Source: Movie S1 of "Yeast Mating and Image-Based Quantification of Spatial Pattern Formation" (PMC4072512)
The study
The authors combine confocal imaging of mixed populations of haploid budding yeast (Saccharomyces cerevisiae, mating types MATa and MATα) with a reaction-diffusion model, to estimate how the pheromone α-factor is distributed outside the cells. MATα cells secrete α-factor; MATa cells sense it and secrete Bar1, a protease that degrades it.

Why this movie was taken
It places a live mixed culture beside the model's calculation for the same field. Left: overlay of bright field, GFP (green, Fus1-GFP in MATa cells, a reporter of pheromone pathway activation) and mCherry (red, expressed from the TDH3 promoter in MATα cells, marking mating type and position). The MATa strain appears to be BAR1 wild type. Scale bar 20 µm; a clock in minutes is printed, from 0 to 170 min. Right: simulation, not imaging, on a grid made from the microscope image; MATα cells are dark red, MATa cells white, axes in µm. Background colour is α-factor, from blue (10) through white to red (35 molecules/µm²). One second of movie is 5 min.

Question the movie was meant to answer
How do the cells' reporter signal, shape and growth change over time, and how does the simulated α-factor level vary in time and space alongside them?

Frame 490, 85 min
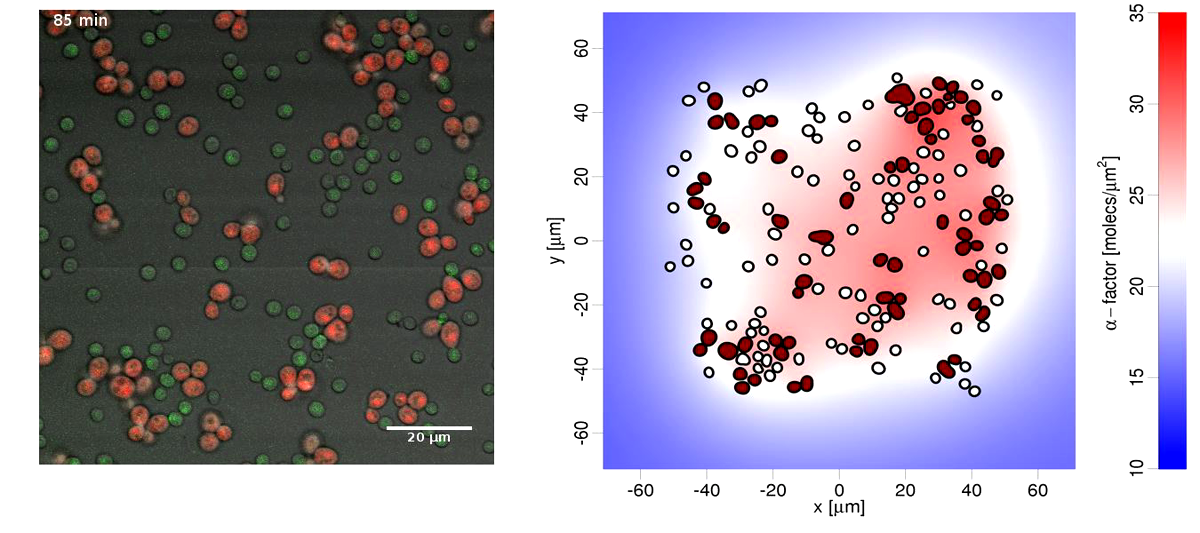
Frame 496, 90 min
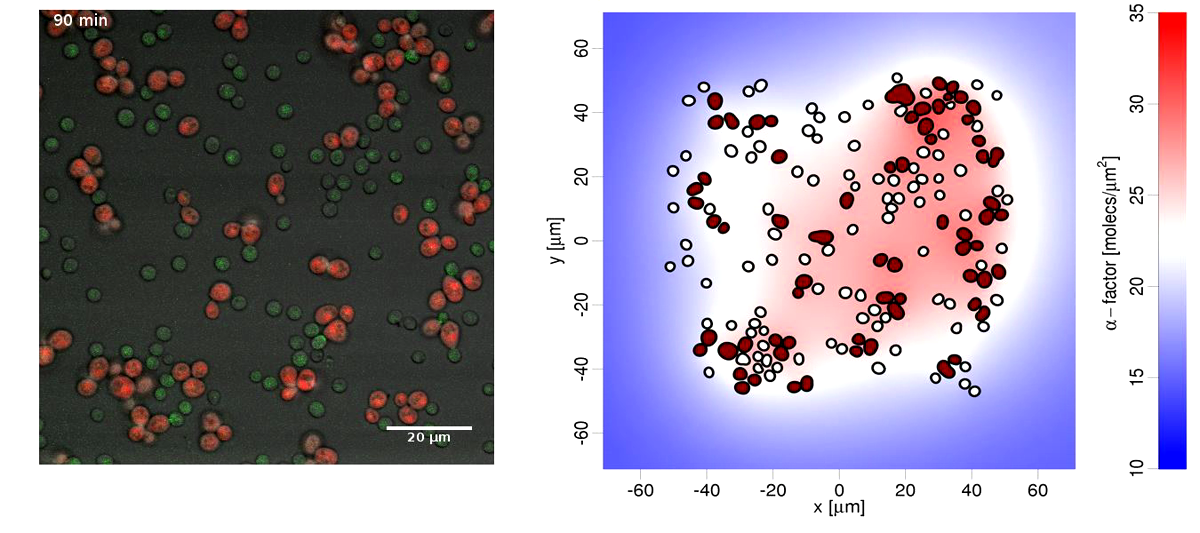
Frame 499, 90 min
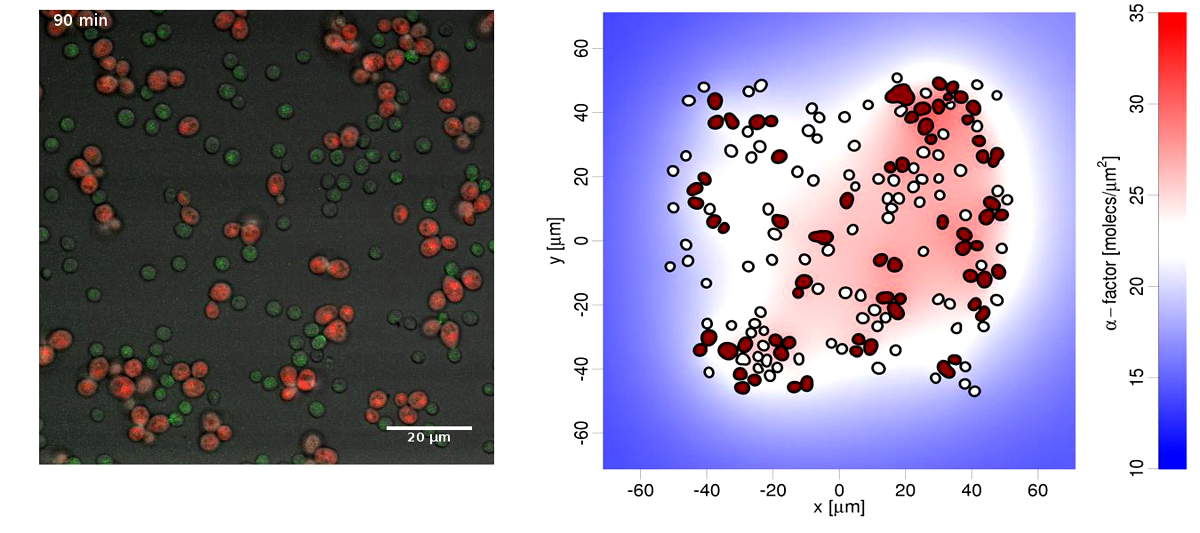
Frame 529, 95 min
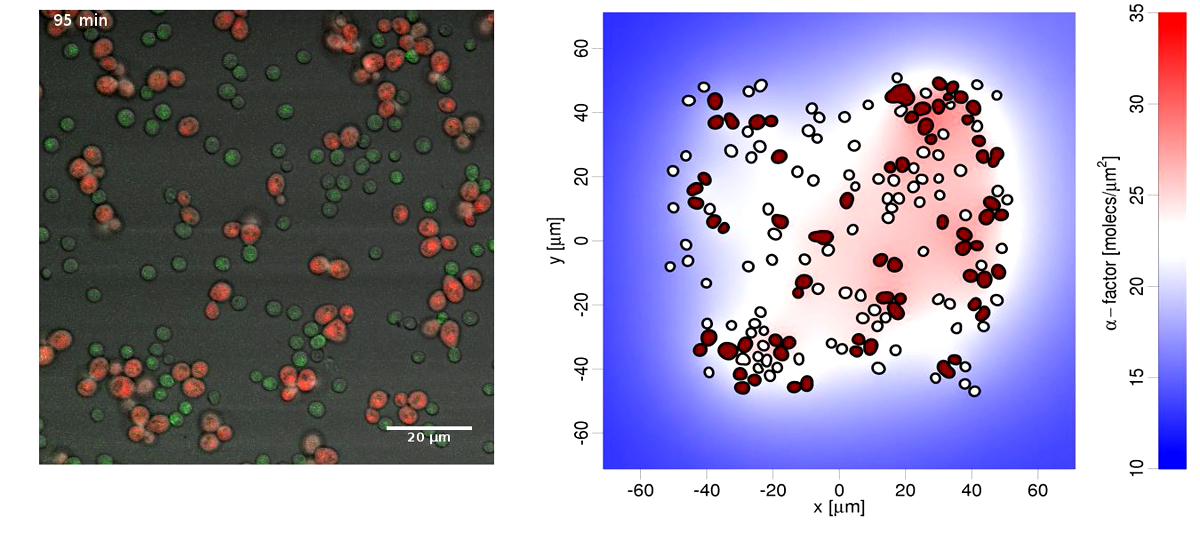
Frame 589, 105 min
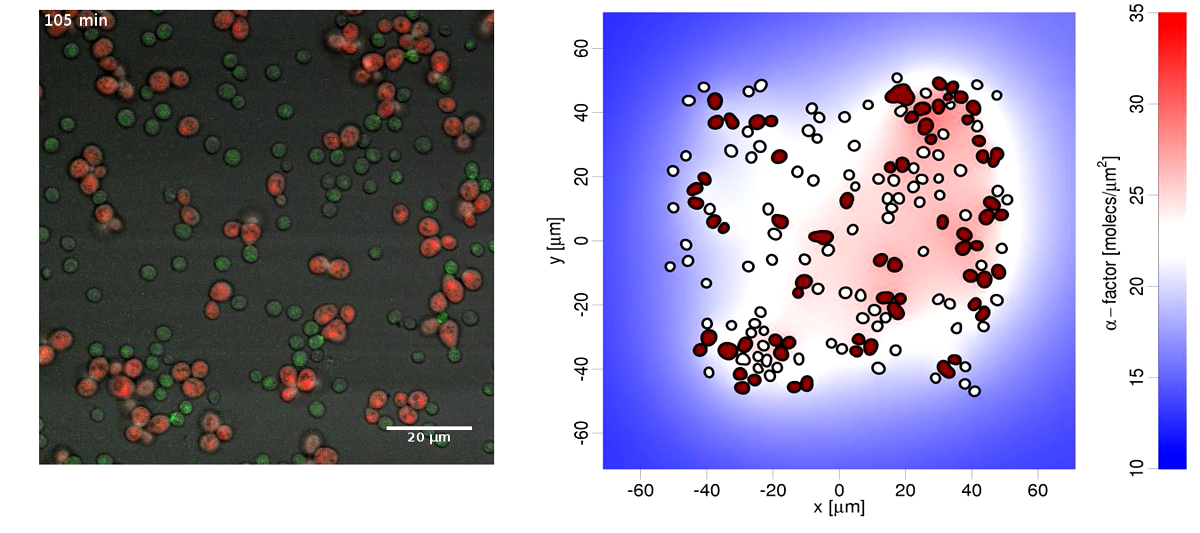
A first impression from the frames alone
Fusion seems timed from when the second partner polarises. Either mating type can polarise first. The wedged MATa cell has a Fus1-GFP focus by 85 min, but the MATα cell drawn out toward it becomes clearly elongated only at about 115-120 min; mixing follows at 165 min. The pear-shaped MATα cell tapers by 85-90 min, but its MATa partner's focus is strong only at 115-120 min; mixing follows at 150 min. In the trio, the MATa cell is polarised by 90-105 min, its MATα partner tapers at about 110-115 min, and mixing follows at 145 min. Measured from the later partner, the delays fall near 30-50 min, narrower than the 25-80 min measured from the first focus. The isolated pair, with only a MATα taper, never mixes. This suggests that mutual commitment, not first contact or first polarity, starts wall removal. The sample is only a few pairs, and I cannot be sure which MATα neighbour the wedged cell fuses with.

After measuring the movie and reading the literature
Does the slower yeast partner set fusion time?
In this movie either yeast partner can visibly respond first, but in the four fusing pairs that can be scored the later partner's response does not predict when the cells fuse, and larger published studies already show fusion following stable mutual pointing by about 20-25 minutes.

When two haploid yeast cells mate, each must point its growth at the other before the shared wall is removed. The first reader proposed that fusion is timed from the slower partner, using three fusing pairs. The decisive tests, a polarity marker in both partners and delay of one partner, cannot be run on this movie, and no second movie exists.

The test that can be run goes against the proposal. Five cells in the field turn mixed. One is cut by the border without a visible partner, leaving four scorable pairs, of which the reader used three. The omitted pair mixes at 130 min, although its MATα partner is visibly pointed only from about 120-125 min. Adding it to the reader's numbers, delays from the second partner run from about 8 to 47 min, and their SD rises from 8.7 to 16.6 min. Fusion times from the start of the movie have an SD of 14.4 min. Across 24 threshold settings the second onset was tighter than the first in 20, which favours the proposal, but tighter than the plain clock in only 5. Shuffled fusion times usually did as well. Of eight pairs that the authors arrow, four have not mixed by 170 min. One of these, with a focus and a neck facing each other, waits 30-105 min depending on threshold, with a slight late rise in red.

Parts of the observation hold. The mixing times of 145, 150 and 165 min are right. Either sex can lead, one clear case each: the pear-shaped MATα is drawn out some 30 min before its partner's focus, and the wedged MATa cell has its focus before its partner elongates. The trio cannot be ordered. The signs compared are unequal, shape in one sex and Fus1-GFP in the other, and unselected MATα cells can reach the same shape index.

The source paper shows these pairs, but I found no order or delay. The idea itself is answered elsewhere. Imaging Bem1 in both partners gave a search of 10-120 min, then a consistent committed phase of about 20 min, with first-born cells waiting for the second. Another study gives about 25 min from co-orientation to fusion, and loss of reception in one partner prevents commitment.

I therefore claim only that these four pairs do not support the timing rule. They do not refute it, and the cause of wall removal is untested here.

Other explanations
1. Mutual commitment really does start wall removal, but this movie cannot show it. Likely as biology (about 60%), not exclusive with the above. For: published work; the isolated MATα taper (1 of 1) does not mix. Against as a reading of this movie: delays of about 8-47 min in 4 pairs and an unmixed neck pair.
2. Marker mismatch: MATα has no polarity marker and Fus1-GFP must accumulate, so leads and lags are partly apparent. About 50% as a contributor. For: taper onset moves by 25-70 min with threshold and unselected MATα cells reach similar indices. Against: the pear's lead is large by eye.
3. Focus drift, splice or display change explains the mixing times: about 5%. Red level stays 85-91 and mixing is abrupt and pair-specific; the 85 min image is shown only briefly. Defocus does affect the wedged pair's MATα.
4. Fusion is timed from the MATa focus alone: about 15%. SD 21 min, no better.

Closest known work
PMC6818790 (opened) is nearest: Bem1 in both partners, 2 min sampling, n=246. Indecisive phase 10-120 min, committed phase consistently about 20 min to fusion; first-born cells stay indecisive until the second is ready; committed phase equal for first- and second-born and for a and α; projection growth only in the committed phase. Same: fusion timed from commitment, earlier cell waits, with a marker the reader proposed. Differs: Bem1 rather than shape or Fus1, and no lone early commitment on average.
PMC12363806 (opened): commitment defined as co-orientation of both sites; fusion about 25 min later (n=170); prolonged commitment without fusion in mutants lacking Fig2.
PMC9027094 (opened): with one partner lacking receptors only kiss-and-run encounters occur.
PMC10569529 (opened): alignment of both sites starts the committed phase ending in fusion.
PMC3718343 (opened): 2013 review, how engagement timing is sensed was unknown.
PMC4199604 (opened): enzyme trapping between apposed walls; no pair timing found in the passages read.
PMC9635292: tried, not in the open collection, not read.
Left as new: only the one-sided early taper described under novel case.

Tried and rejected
Protrusion ratio along the pair axis is noisy (about 0.1-0.2 between frames) and failed on the wedged MATα at 125 min, so axis ratio was used there. The first roundness control failed; its replacement showed that the taper index is not specific, though some components may hold more than one cell. Focus/back ratio was unstable when the background was low, so absolute front focus was used. Splice and clock errors were considered and do not move mixing beyond the 5 min sampling. A yellow-pixel census also flagged x 305, y 460 and x 411, y 50; by eye neither is a filled mixed cell. The arrowed MATa at x 412, y 63 touches several MATα cells and stays green, so it has no assignable partner. The lower-left pair had a focus at about 95-115 min that faded without stable taper.

